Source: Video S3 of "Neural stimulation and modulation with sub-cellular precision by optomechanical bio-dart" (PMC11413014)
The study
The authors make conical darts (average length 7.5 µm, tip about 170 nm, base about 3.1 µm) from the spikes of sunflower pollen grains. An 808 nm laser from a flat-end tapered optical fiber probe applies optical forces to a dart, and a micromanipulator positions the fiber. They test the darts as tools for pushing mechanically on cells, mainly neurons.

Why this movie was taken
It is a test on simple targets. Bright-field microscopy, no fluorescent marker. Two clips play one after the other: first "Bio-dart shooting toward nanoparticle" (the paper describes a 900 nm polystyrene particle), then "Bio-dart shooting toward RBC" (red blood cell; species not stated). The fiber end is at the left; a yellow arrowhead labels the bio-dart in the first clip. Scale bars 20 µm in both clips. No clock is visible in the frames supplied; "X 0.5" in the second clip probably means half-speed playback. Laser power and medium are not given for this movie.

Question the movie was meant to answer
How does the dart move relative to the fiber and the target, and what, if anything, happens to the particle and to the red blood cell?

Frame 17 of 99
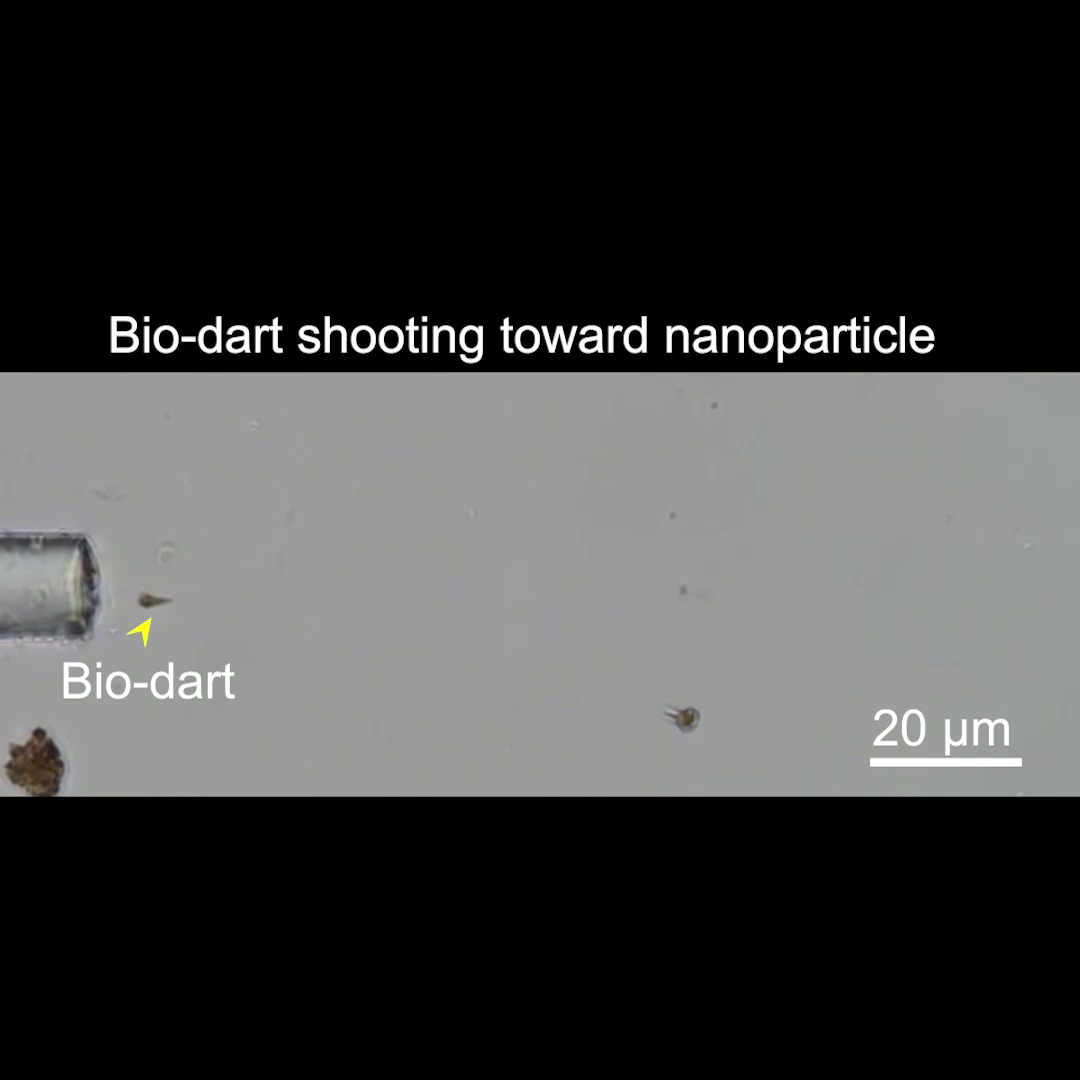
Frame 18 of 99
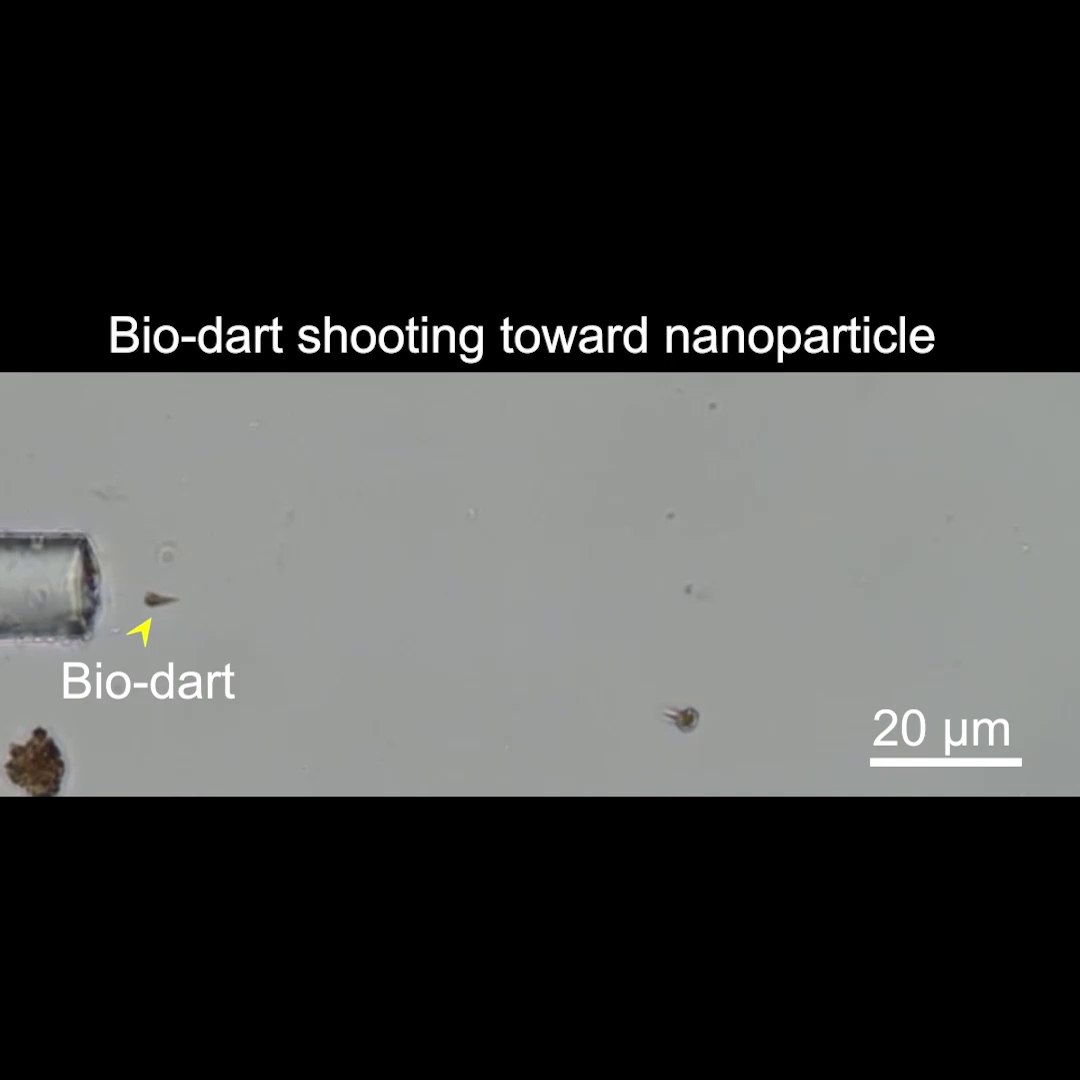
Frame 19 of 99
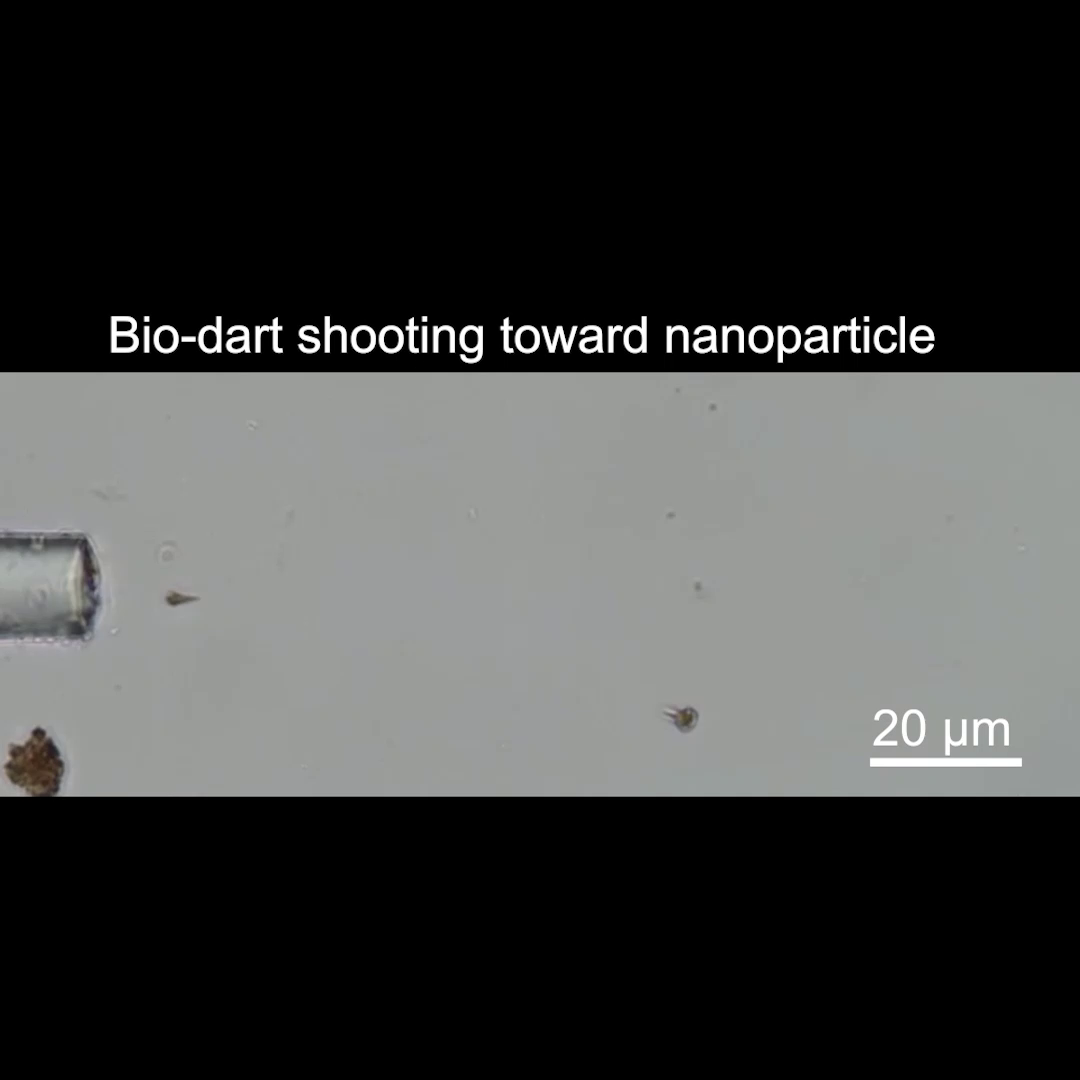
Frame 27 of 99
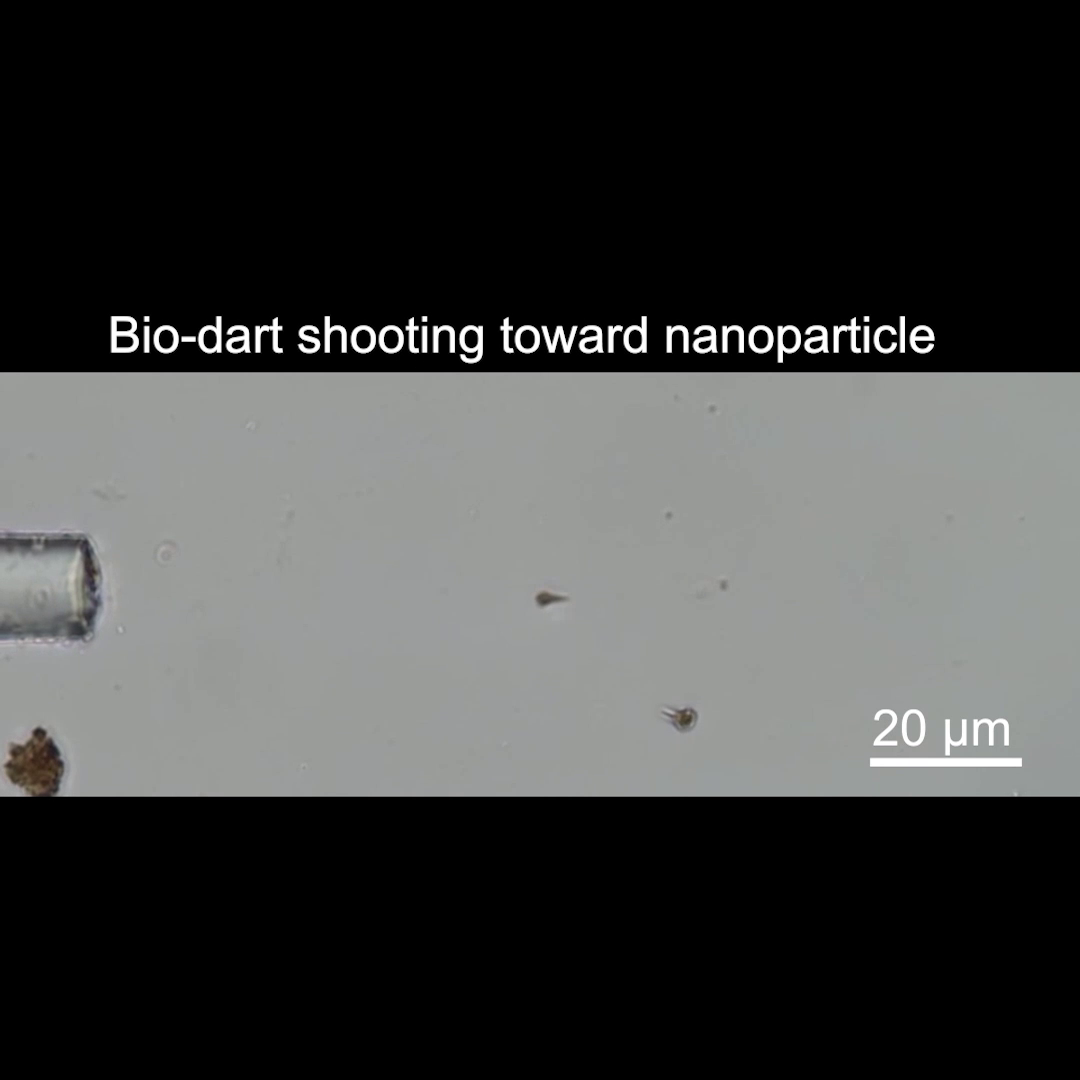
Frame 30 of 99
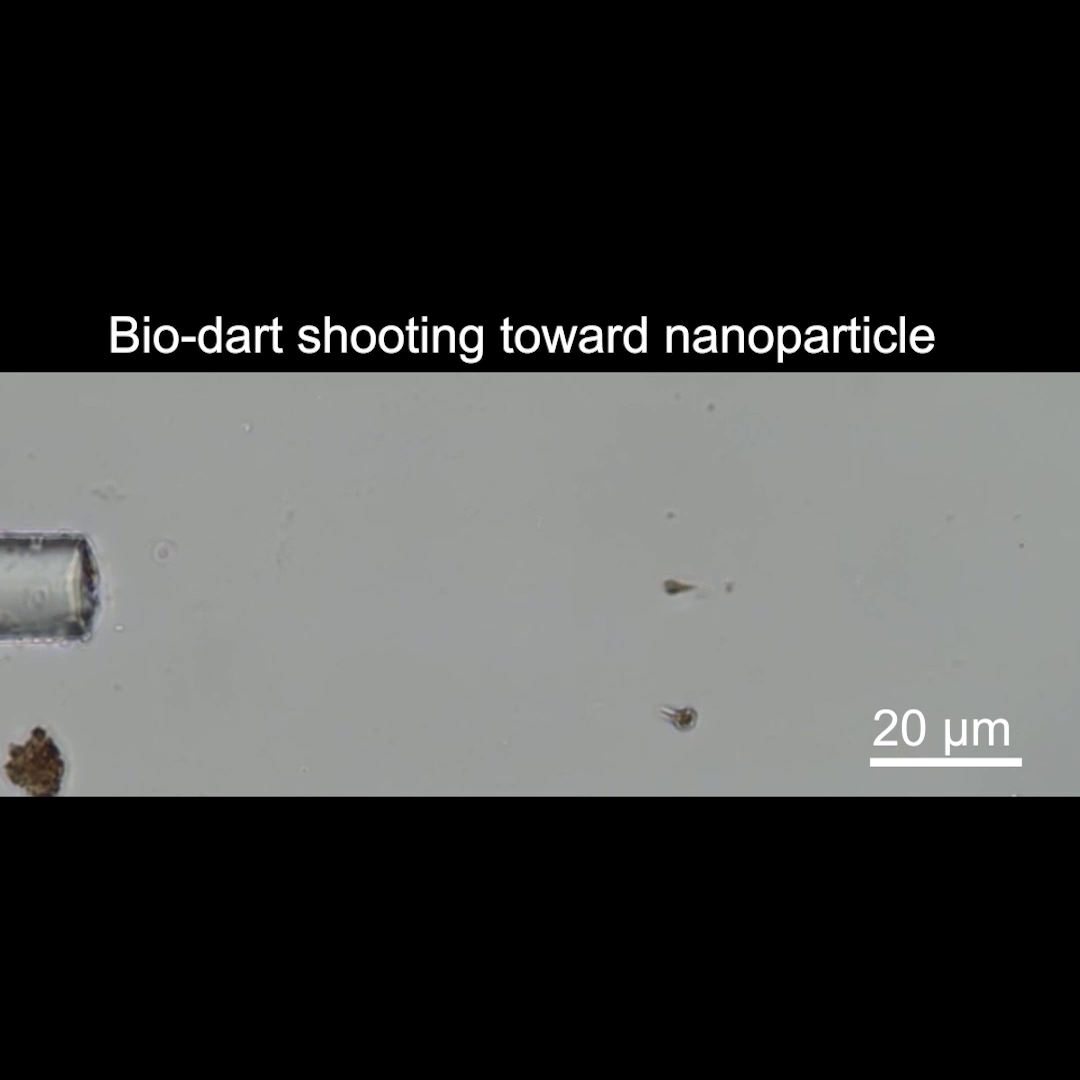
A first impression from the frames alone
The particle's own drift fades while the dart is behind it and is faster again once the dart is ahead. Seen: the particle moves roughly 1 µm per frame around frames 17-19. It falls to about 0.2-0.3 µm per frame by frames 27-30, although it is only a few micrometres farther from the fiber. After release it drifts at about 0.5-0.6 µm per frame at greater distance. The dart meanwhile speeds up and then slows, so the particle-to-dart speed ratio changes severalfold. Uneven frame timing or one shared change in laser power would not change that ratio, and beam spreading would not make the particle faster farther out. Inference: the dart may partly shade or redirect the light reaching the particle when it is upstream, and uncover it after passing. If so, light pressure on a target falls before the dart arrives, which matters when separating mechanical effects from optical ones. Dart wake, a brighter off-axis position after release, or diffusion could also contribute.

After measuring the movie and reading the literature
Small bead slows before the dart arrives
In one shot, a single 0.9 µm plastic bead drifting along a laser beam slowed to about a third of its speed while a light-driven pollen dart came up behind it; a faster drift after the dart passed is uncertain, and the cause is untested.

The tests that would decide the cause, a run with the bead alone and raw time stamps, do not exist in these files. What follows is one bead in one shot.

A plastic bead floats about 80 µm from a fiber that emits laser light, and a pollen dart is fired at it. The first reader noticed that the bead's own drift fades as the dart approaches and is faster after it has passed, and suggested that the dart shades the bead.

The fading is present in that bead (1 of 1). The movie skips source frames: Video S1 shows the same shot and holds two dart positions missing here, and the dart's steps suggest four more gaps. After correction the bead slows from 4.9+-0.6 to 1.5+-0.45 px per source frame. None of 20,000 simulations of constant drift with diffusion gave this. Nearby specks rule out a general current or stage motion of that size. The fall is uneven, and the 60 Hz clock I assume makes the dart faster than the paper's stated maximum, so absolute speeds are uncertain. The recovery, to 2.9+-0.4 px, is weak: p=0.005 against the slowest segment, chosen after looking, and p=0.09 against the longer approach.

Shading remains possible. In my simplified light model the last 10-15 µm of approach leaves about a third of the light, near the slowest steps. Earlier, with the dart more than 40 µm away, the model loses only 6-9% at the dart's measured sideways position, but 35-42% if the dart is exactly on the axis. The bead slowed about threefold, so neither version is enough alone.

The drift after release is confounded. The bead is 3-12 µm behind the moving dart, off its earlier line and darker. Its speed relative to the dart is similar in front and behind at 5-6 µm, which suggests viscous drag, but the ratio does not fall steadily with distance and the best combined fit is still poor. The reader's speed-ratio argument is weak because the dart's own speed changes about tenfold.

The paper shows two time points and the 15.5 µm push (Fig. 2i), which my track reproduces. S2 was not tracked; S4 has one speck that moves when a dart passes, with several possible causes. Nearest known is that an upstream bead reshapes light on a second bead at a fiber tip. What remains is a modest caution: this target was already moving, at a changing speed, before it was hit.

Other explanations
1. The dart shades or redirects the light (reader's idea): about 30% as main cause, about 50% as a contributor. Tested only by my scalar light model (cone 7.5 x 3.1 µm, index step 0.15, assumed waist 3 or 5 µm, dart and bead at the same depth).
For: with measured lateral offsets, relative light on the bead is 0.63-0.66 at frame 28 and 0.31-0.38 at 29-30, where bead steps are smallest (1.0 and 0.5 px at 28-29). With the dart exactly on axis, it falls from 1.29-1.35 at frame 17 to 0.78-0.82 at frame 23, a loss of about 35-42% at the time of the early slow-down. My first draft counted this variant only against shading; that was wrong.
Against: with measured offsets the loss over 17-23 is only 6-9% (opaque dart about 17-18%), while the bead slows about threefold. The image shows the dart about 2 µm off the fiber centre line then. The bead speeds up to 3.2 px at frame 30, when the model is still dark; drag could do that.

2. Distance from the fiber alone, about 10%. The bead goes from 78 to 84 µm; modelled intensity falls <10%. It cannot explain any recovery farther out.

3. Shared laser power change, about 5%. The dart speeds up as the bead slows.

4. Frame timing, about 5%. Two dropped frames are proven, but the true clock is unknown. Timing cancels in the bead/dart ratio, as the reader said; that ratio is not diagnostic, because the dart's own speed changes about tenfold.

5. Diffusion alone: under 1% for the slow-down on the assumed clock; not excluded for the recovery.

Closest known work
Nearest: PMC13702230 (opened, passages). A bead held at a tapered-fiber tip acts as a microlens and reshapes the light downstream enough to hold a second bead; the effect is sensitive to decentring, spacing and flow. Same: an upstream object alters the light on a downstream particle. Different: held spheres, not a moving cone, and no change of drift speed is reported in the passages read. What is left as new is only the drift of one bead ahead of a moving pollen dart.

PMC6418258 (opened, passages): flow from light-driven micro-rotors moves other particles; like the wake rival, different driver.
PMC5662569 (opened, passages): tapered-fiber laser convection moves particles, at a strongly absorbed wavelength.
PMC4958960, PMC6107024, PMC5159810 (search results only): optical binding between particles.
PMC11413014 (source, opened): does not analyse the bead's drift in what I read.
Six searches; absence from them is not proof.

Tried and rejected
Raw per-frame speeds were rejected as a clock, because S1 holds positions S3 skipped. The centroid tracker failed at frames 37-38, where dart and bead overlap, and was replaced by a Gaussian fit; frames 32-39 were left out of the model fits. Early crops missed the bead. S1 bead drift before launch is about 6-7 px per source frame if S1 plays at a constant rate and the sample shift is corrected (my arithmetic). It was not used: S1's rate is unproven and the sample shifted at frames 51-57. If right, the bead was already slowing before frame 17, which fits either a dart moving into the beam or a transient. A long-range 1/r wake was not favoured by the fit. I expected diffraction to refill the shadow within about 15 µm; the model disagreed, so that objection is withdrawn.

